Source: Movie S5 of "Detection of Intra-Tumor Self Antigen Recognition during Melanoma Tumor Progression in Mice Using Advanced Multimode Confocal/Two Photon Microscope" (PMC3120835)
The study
The authors built a combined reflectance confocal/two-photon microscope and used it to film small numbers of transferred CD8+ T cells inside B16 melanomas growing under the skin of living, anaesthetised mice.

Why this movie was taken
It compares two T cell types in the same tumour. Pmel-1 T cells (CFP, shown cyan) recognise gp100, a self antigen of melanoma; OT-I T cells (GFP, shown red) recognise OVA, which this tumour does not express, and serve as the non-specific control. Tumour cells express YFP (green; its density is reduced in the display so the T cells can be seen). Filmed 7 days after transfer of 3×10^5 naive cells of each type. Single 3D view, a close-up of one region of a larger mosaic. Lines are representative tracks (blue Pmel-1, red OT-I). Arrows (white Pmel-1, black OT-I) mark example cells engaged with tumour cells at the start. About 77 s per frame, about 47 min by the printed clock; printed grid unit appears to be 27.2 µm.

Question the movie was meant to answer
How do Pmel-1 and OT-I T cells each move and contact tumour cells within the same tumour region?

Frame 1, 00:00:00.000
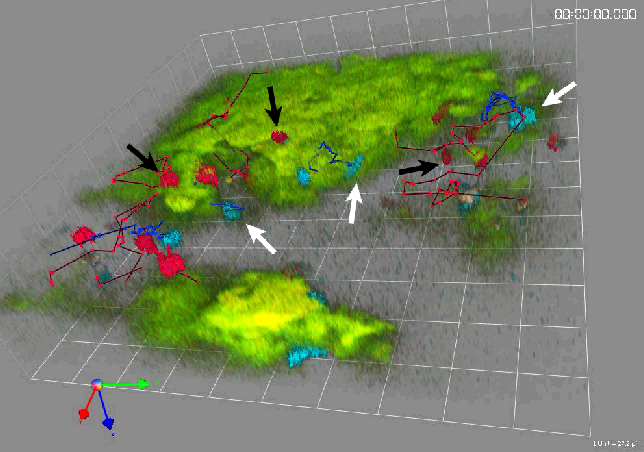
Two populations of CD8+ T cells share one living B16 melanoma, and what separates them is whether their receptor can recognise the tumour. T cells crawl through tissue by amoeboid movement. In other systems, a receptor that binds its peptide on MHC class I raises calcium and strengthens integrin adhesion, so the cell slows and can deliver its lytic granules. Pmel-1 cells could receive that signal from gp100, if the melanoma cells present enough of it; OT-I cells should find no OVA here and so report how T cells move and touch tumour without specific antigen.

At the start, both types have already entered the tumour, intermingling along the edges of the dense YFP-expressing masses and in the space between them. That space may hold stroma, vessels or dim tumour cells, since YFP is reduced in the display. The arrowed cells of both types lie against tumour cells, so contact alone does not reveal antigen recognition; how long it lasts should be more informative. The tracks, apparently drawn ahead for the whole movie, are mostly compact for Pmel-1 and more extended for OT-I, although one Pmel-1 track runs long and straight. These are selected examples, and one frame cannot show motion or killing.

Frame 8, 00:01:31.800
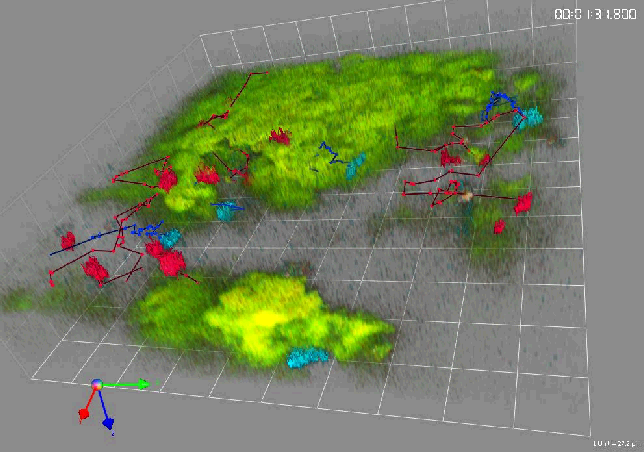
Over the first minute and a half, both T cell types include cells that hold their place against tumour, so short contacts do not require recognition of gp100. All three arrowed OT-I cells remain within about a cell diameter of where they began, as do the three arrowed Pmel-1 cells, though their outlines change. Without OVA, the OT-I cells are probably held by adhesion or confinement, or are pausing between steps; a Pmel-1 stop could have the same causes.

Elsewhere, the OT-I cells in the gap left of the lower mass rearrange: one smaller cell closes on its larger neighbour, and two cells now lie where one was conspicuous. Two OT-I cells also become distinct beside the small tumour island, while others near the upper mass fade. Two Pmel-1 cells, one on the upper mass and one on the lower mass's rim, are no longer visible. Crawling in depth could explain these changes, but so could slight tissue drift, so they are not evidence of death or detachment.

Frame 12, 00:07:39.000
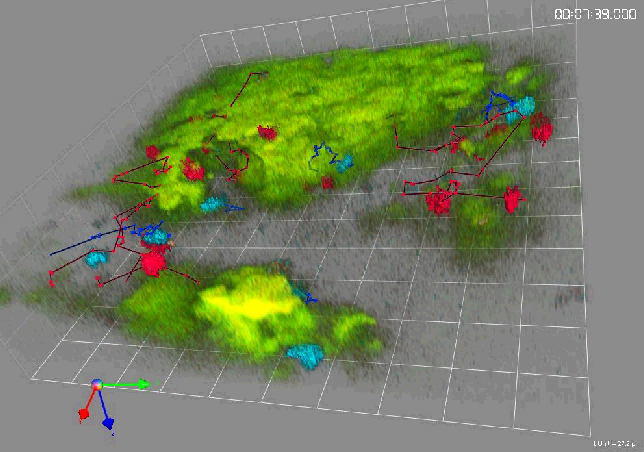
Over these six minutes the example cells begin to separate: all three arrowed Pmel-1 cells stay with their tumour, while two of the three arrowed OT-I cells do not. The OT-I cell on the lobe probably crawls off it to the neighbouring tumour ridge, about half a grid unit away, and the one near the small island is no longer resolved at its site. The OT-I cell on the upper mass stays, and others persist beside it and by the island, so adhesion or confinement can probably hold a cell without antigen.

The Pmel-1 cells at the upper mass's front edge and far end move only as the tumour does, which is tissue drift rather than crawling. The one beside the lobe fades and returns, as does one on the lower mass's shoulder, which favours depth changes over death. The Pmel-1 cell under the lower mass stays attached while becoming more compact.

Elsewhere, an OT-I cell touches the lower mass's upper edge for two time points and is then gone, and two others leave the gap beyond. gp100 signalling may prolong Pmel-1 arrest, but it is not shown here. No tumour killing is evident.

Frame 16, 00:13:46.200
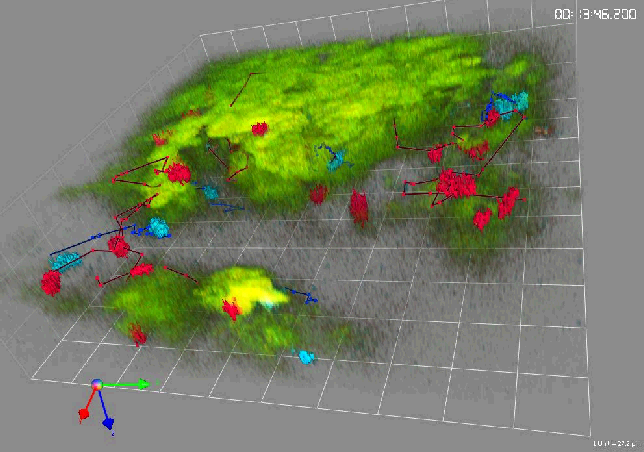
The OT-I cells, without their antigen, are patrolling the tumour more actively than the Pmel-1 cells, though neither type behaves uniformly. One OT-I cell crawls along the upper mass's far surface for three successive time points, then is lost from view. In the gap left of the lower mass, a smaller OT-I cell separates from the larger neighbour it had joined, so that pairing was temporary. More OT-I cells gather around the small island, yet the arrowed one on the upper mass barely moves.

The Pmel-1 cells at the upper mass's front edge and far end still hold their places, consistent with prolonged engagement. The outer Pmel-1 cell in the left gap shifts away from the masses, but much of that is the tissue drifting with it; its own movement is only about a cell diameter. Pmel-1 cells can therefore make small steps, perhaps where gp100 presentation is weak or absent.

The lower mass loses YFP signal along its underside as its attached Pmel-1 cell shrinks and an OT-I cell emerges on it. Because tumour and T cell dwindle together, tissue slipping out of the imaged depth or displayed volume is likelier than killing.

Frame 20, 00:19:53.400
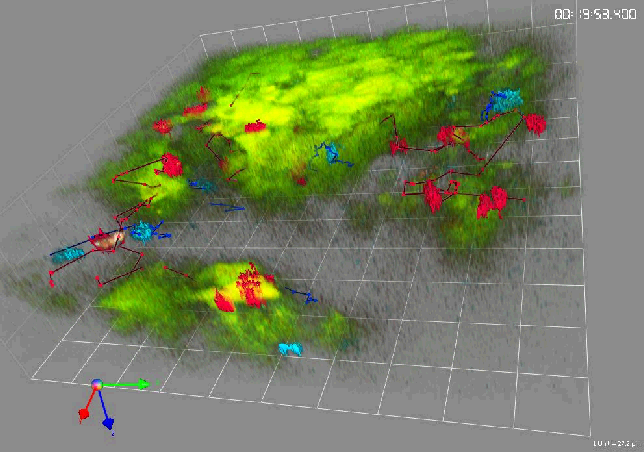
The OT-I cells keep searching without their antigen, while the clearest Pmel-1 cells remain arrested. In the left gap, an OT-I cell leaves its position beside a Pmel-1 cell, stretches along its path and crawls roughly one grid unit to reach another OT-I cell, where the two signals merge. The Pmel-1 cell it left now moves little beyond the shared tissue drift, so its earlier small step has ended.

Around the small island, OT-I cells shift and regroup; the two on it draw together. The Pmel-1 cells at the upper mass's front edge and far end stay put, consistent with gp100-dependent arrest but not proof of it, because OT-I cells on that mass also linger.

At the lower mass, the attached Pmel-1 cell vanishes and a similar one returns with YFP signal, supporting a depth shift over killing. Pmel-1 and OT-I signals also alternate on its bright part, too abruptly to establish one cell type displacing the other.

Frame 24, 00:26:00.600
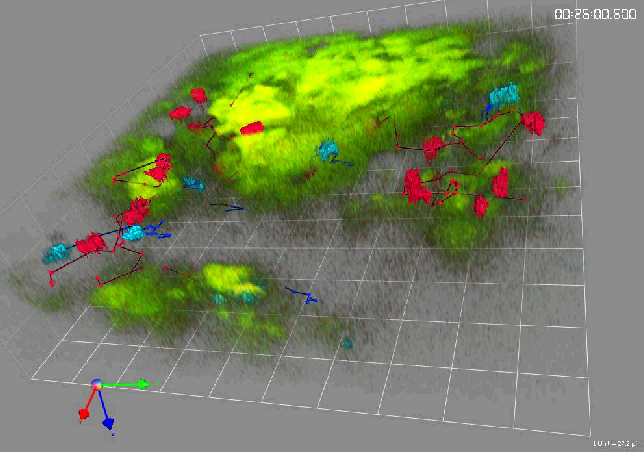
Without a recognised antigen, the OT-I cells keep making brief encounters and moving on, even with other T cells. In the left gap, the merged OT-I signal resolves into two cells: one squeezes past the neighbouring Pmel-1 cell to the edge of the upper mass's lobe, while the other stays near the meeting point. Their meeting was therefore temporary. Both Pmel-1 cells in this gap shift little beyond the drift they share with the tumour, so they are being carried rather than crawling.

OT-I cells around the small island still regroup, one appearing there for two time points and then being lost. Pmel-1 cells at the upper mass's front edge and far end stay arrested, but the OT-I cell beside the far one barely moves either, nor does the arrowed OT-I cell on the upper mass, so lingering still cannot be read as gp100 recognition.

On the lower mass, two OT-I-coded patches become Pmel-1-coded at nearly the same sites, then dim. Such a paired swap suggests ambiguous fluorescence assignment there rather than cell replacement. YFP also weakens, probably from depth or signal change; killing is not shown.

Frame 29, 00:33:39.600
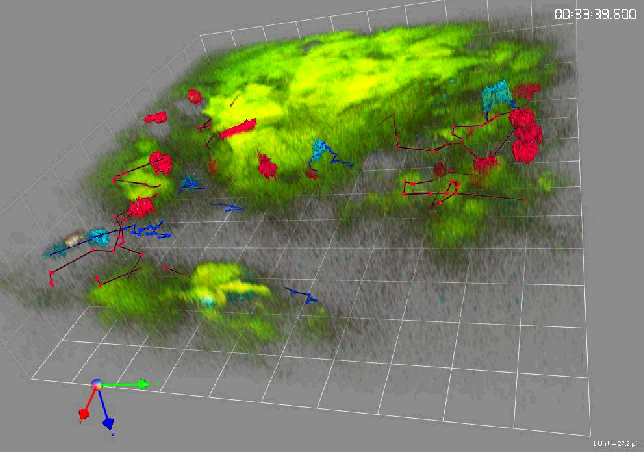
The OT-I cells around the small island now cross it together, a sustained relocation without their antigen. Two merge over the island and join the elongated OT-I cell at its edge, and the combined signal then moves toward the far end of the upper mass. There it resolves beside the OT-I cell that had lingered, forming a column of closely packed cells. They probably followed a shared path or chemokine cue, though merging prevents tracing each cell.

The neighbouring Pmel-1 cell holds its place despite this traffic, as does the one at the front edge while reshaping, which fits antigen-dependent arrest. The arrowed OT-I cell on the upper mass, which had kept its place since the start, stretches at the end of this interval, as a cell about to crawl does. In the left gap, the inner Pmel-1 cell pauses, then steps outward by about half a grid unit within one time point.

The other OT-I cell there gives way to a patch of mixed signal, so its fate is uncertain. Two OT-I cells on the upper mass's lobe stay put. The lower mass flickers in YFP and recovers, arguing against killing.

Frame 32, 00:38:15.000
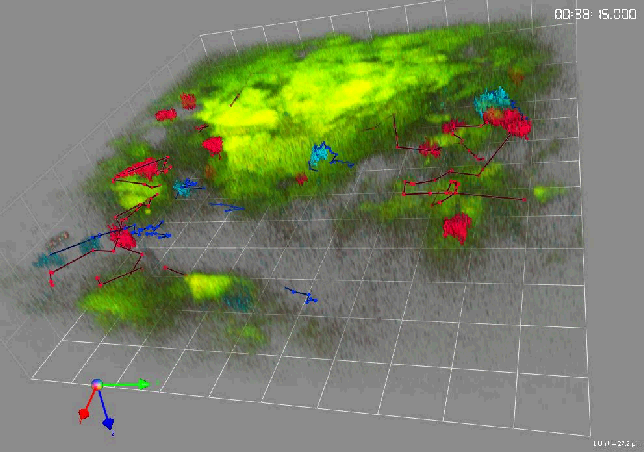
The OT-I column at the upper mass's far end disperses, so that cluster was a passing encounter, as expected of cells searching without their antigen. One OT-I cell moves outward while others spread toward the small island. Two OT-I signals then close against the arrested Pmel-1 cell, and another appears below the island. That Pmel-1 cell and the one at the front edge still hold their places, consistent with gp100-dependent arrest.

OT-I arrest on the upper mass proves reversible. On the lobe, the lower OT-I cell leaves for the left gap, while the remaining OT-I signal broadens, either one cell stretching or two touching. The departing cell probably passes through a mixed-signal patch before reappearing as OT-I, so mixed signal need not mean cell loss. On the main mass, the arrowed OT-I cell gives up the place it had held for some 32 minutes and apparently rounds up at the mass's edge; another OT-I cell is lost from view.

The lower mass again loses YFP as its small Pmel-1 spot disappears; depth or signal fluctuation remains likelier than killing.

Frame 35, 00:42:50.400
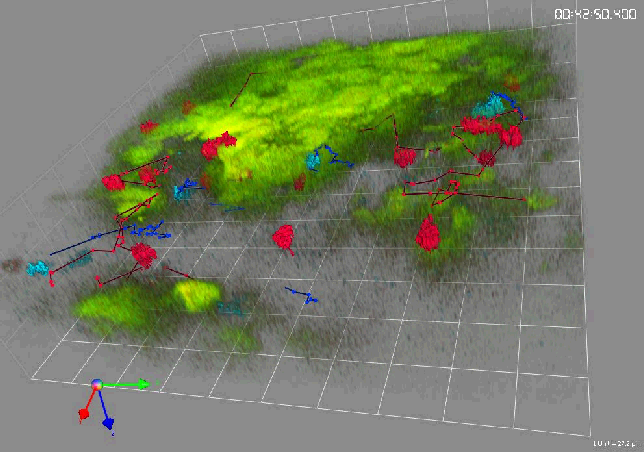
The OT-I cells go on searching and regrouping without their antigen, while the clearest Pmel-1 cells stay arrested. At the upper mass's far end, the OT-I cluster remains beside the Pmel-1 cell but loosens into separate cells, one now toward the island. That Pmel-1 cell and the one at the front edge shift little beyond shared tissue drift, again fitting gp100-dependent arrest.

On the lobe, the broad OT-I signal resolves into two cells, so it was probably two touching; division is possible but unshown. An OT-I cell at the main mass's edge extends progressively along the tumour, or is joined by another. In the left gap, the OT-I cell that had left the lobe crawls toward the lower mass against the drift, while the outer Pmel-1 cell moves only a few micrometres beyond the drift.

A large OT-I cell appears in the open space within one time point, as another returns below the island. Both probably came from another depth; vessel entry cannot be judged. No killing is evident.

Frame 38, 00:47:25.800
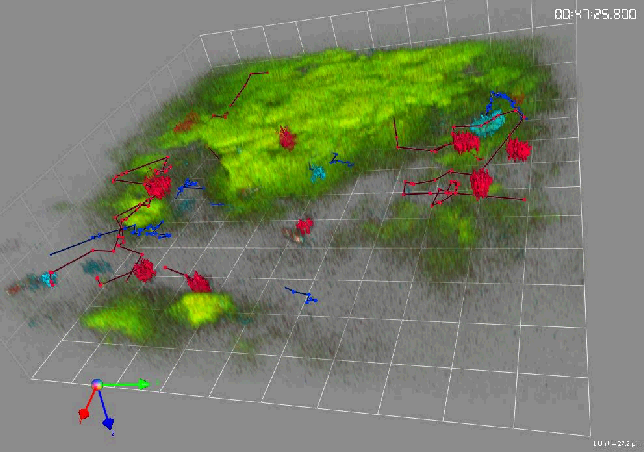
The OT-I cells still search without their antigen as the recording nears its end, and one now meets tumour. The OT-I cell that had left the lobe crosses the left gap in steps of about half a grid unit per time point, reaches the lower mass's bright part and slows against it. Another OT-I cell, first seen beside that mass, takes its place in the gap. The touched tumour keeps its YFP, so no killing is evident.

The OT-I cell under the small island crosses it toward the upper mass's far end, covering over one grid unit, as another nearby is lost or merges. On the main mass, the extended OT-I signal loses its rear part and an OT-I cell then lies farther inward, as when a crawling cell extends and draws up its tail; two separate cells remain possible.

The far Pmel-1 cell broadens but shifts mostly with the tissue, the front-edge cell stays while shrinking, and the one in the cleft beside the lobe fades in place, probably with depth. Over 47 minutes, these three Pmel-1 cells keep to about a cell diameter of their tumour, which fits gp100-dependent arrest, though lingering OT-I cells show that arrest alone does not prove recognition.

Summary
CD8+ T cells crawl through tumour by amoeboid movement. Elsewhere, receptor recognition of peptide–MHC slows them into arrest phases on target cells (PMC9913970), partly through calcium (PMC7051981); here only Pmel-1 cells could get that signal, from gp100. At 00:00 both types already touched tumour. Through 47:25, all three arrowed Pmel-1 cells (upper mass's front edge, its far end, and the cleft beside the lobe) kept to within about a cell diameter of their tumour once shared drift is allowed for. OT-I cells paused, met and parted: two of three arrowed ones had left or been lost by 07:39, several crossed the small island to cluster beside the far Pmel-1 cell between 26:00 and 38:15, and one left the lobe and crossed the left gap to the lower mass between 33:39 and 47:25. Yet the third arrowed OT-I cell barely moved for about 32 minutes before leaving, an OT-I cell beside the far Pmel-1 cell held for at least 27 minutes, and OT-I signal stayed on the lobe throughout. In the left gap, Pmel-1 cells mostly rode the drift; one made a clear step of about half a grid unit. The lower mass lost most of its displayed YFP along with its attached Pmel-1 cell, but in the wider view of this tumour the mass that appears to match keeps a nearly constant YFP area, so tissue leaving the displayed volume explains this better than killing, which was never shown.

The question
The movie answers partly. Both types touch tumour, but their typical behaviour differs: the arrowed Pmel-1 cells stay engaged throughout, while OT-I cells more often make transient contacts and travel farther (left gap, 07:39, 26:00 and 47:25; small island, 26:00 to 47:25). The difference is one of tendency, because some OT-I cells linger as long as Pmel-1 cells and some Pmel-1 cells step. Few cells, hand-picked tracks, cells leaving the imaged depth and merging signals prevent a reliable comparison of speed or contact time; uncorrected drift of up to about one grid unit in the left gap would exaggerate Pmel-1 movement. If the stated 77 s spacing is right rather than the printed clock, every duration is about a sixth shorter. That gp100 recognition causes the Pmel-1 arrest is consistent with the movie but not demonstrated; in the study's companion movie of an OVA-expressing tumour most trackable OT-I cells do stay in place, which supports antigen as a cause.

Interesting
1. OT-I cells can linger on tumour without OVA, for over half an hour in one case, and then leave. Adhesion, confinement or inhibitory signals may hold them. The lingering is fairly certain, its cause unknown. Integrin blockade, or OVA-expressing tumour beside OVA-negative tumour, with drift correction, would separate these from antigen-driven arrest.

2. Pmel-1 behaviour may vary with place: cells against the upper mass stay, while one in the left gap makes a distinct step. Local gp100–MHC presentation may set arrest. Confidence is low, because most of the apparent left-gap migration is tissue drift. A calcium or Nur77 reporter in Pmel-1 cells, with MHC-I-deficient tumour patches, could test it.

3. OT-I cells converge beside the arrested far Pmel-1 cell, where one OT-I cell already waited. Elsewhere, T cells engaging cognate targets recruit others regardless of receptor specificity through CCL3, CCL4 and CCR5 (PMC7669268), so an activated Pmel-1 cell might attract bystanders; a stromal path might also channel them. The clustering is clear, attraction is speculative. Comparing arrivals near Pmel-1 cells with randomised positions, imaging collagen and vessels, and blocking CCR5 or CXCR3 would distinguish these.

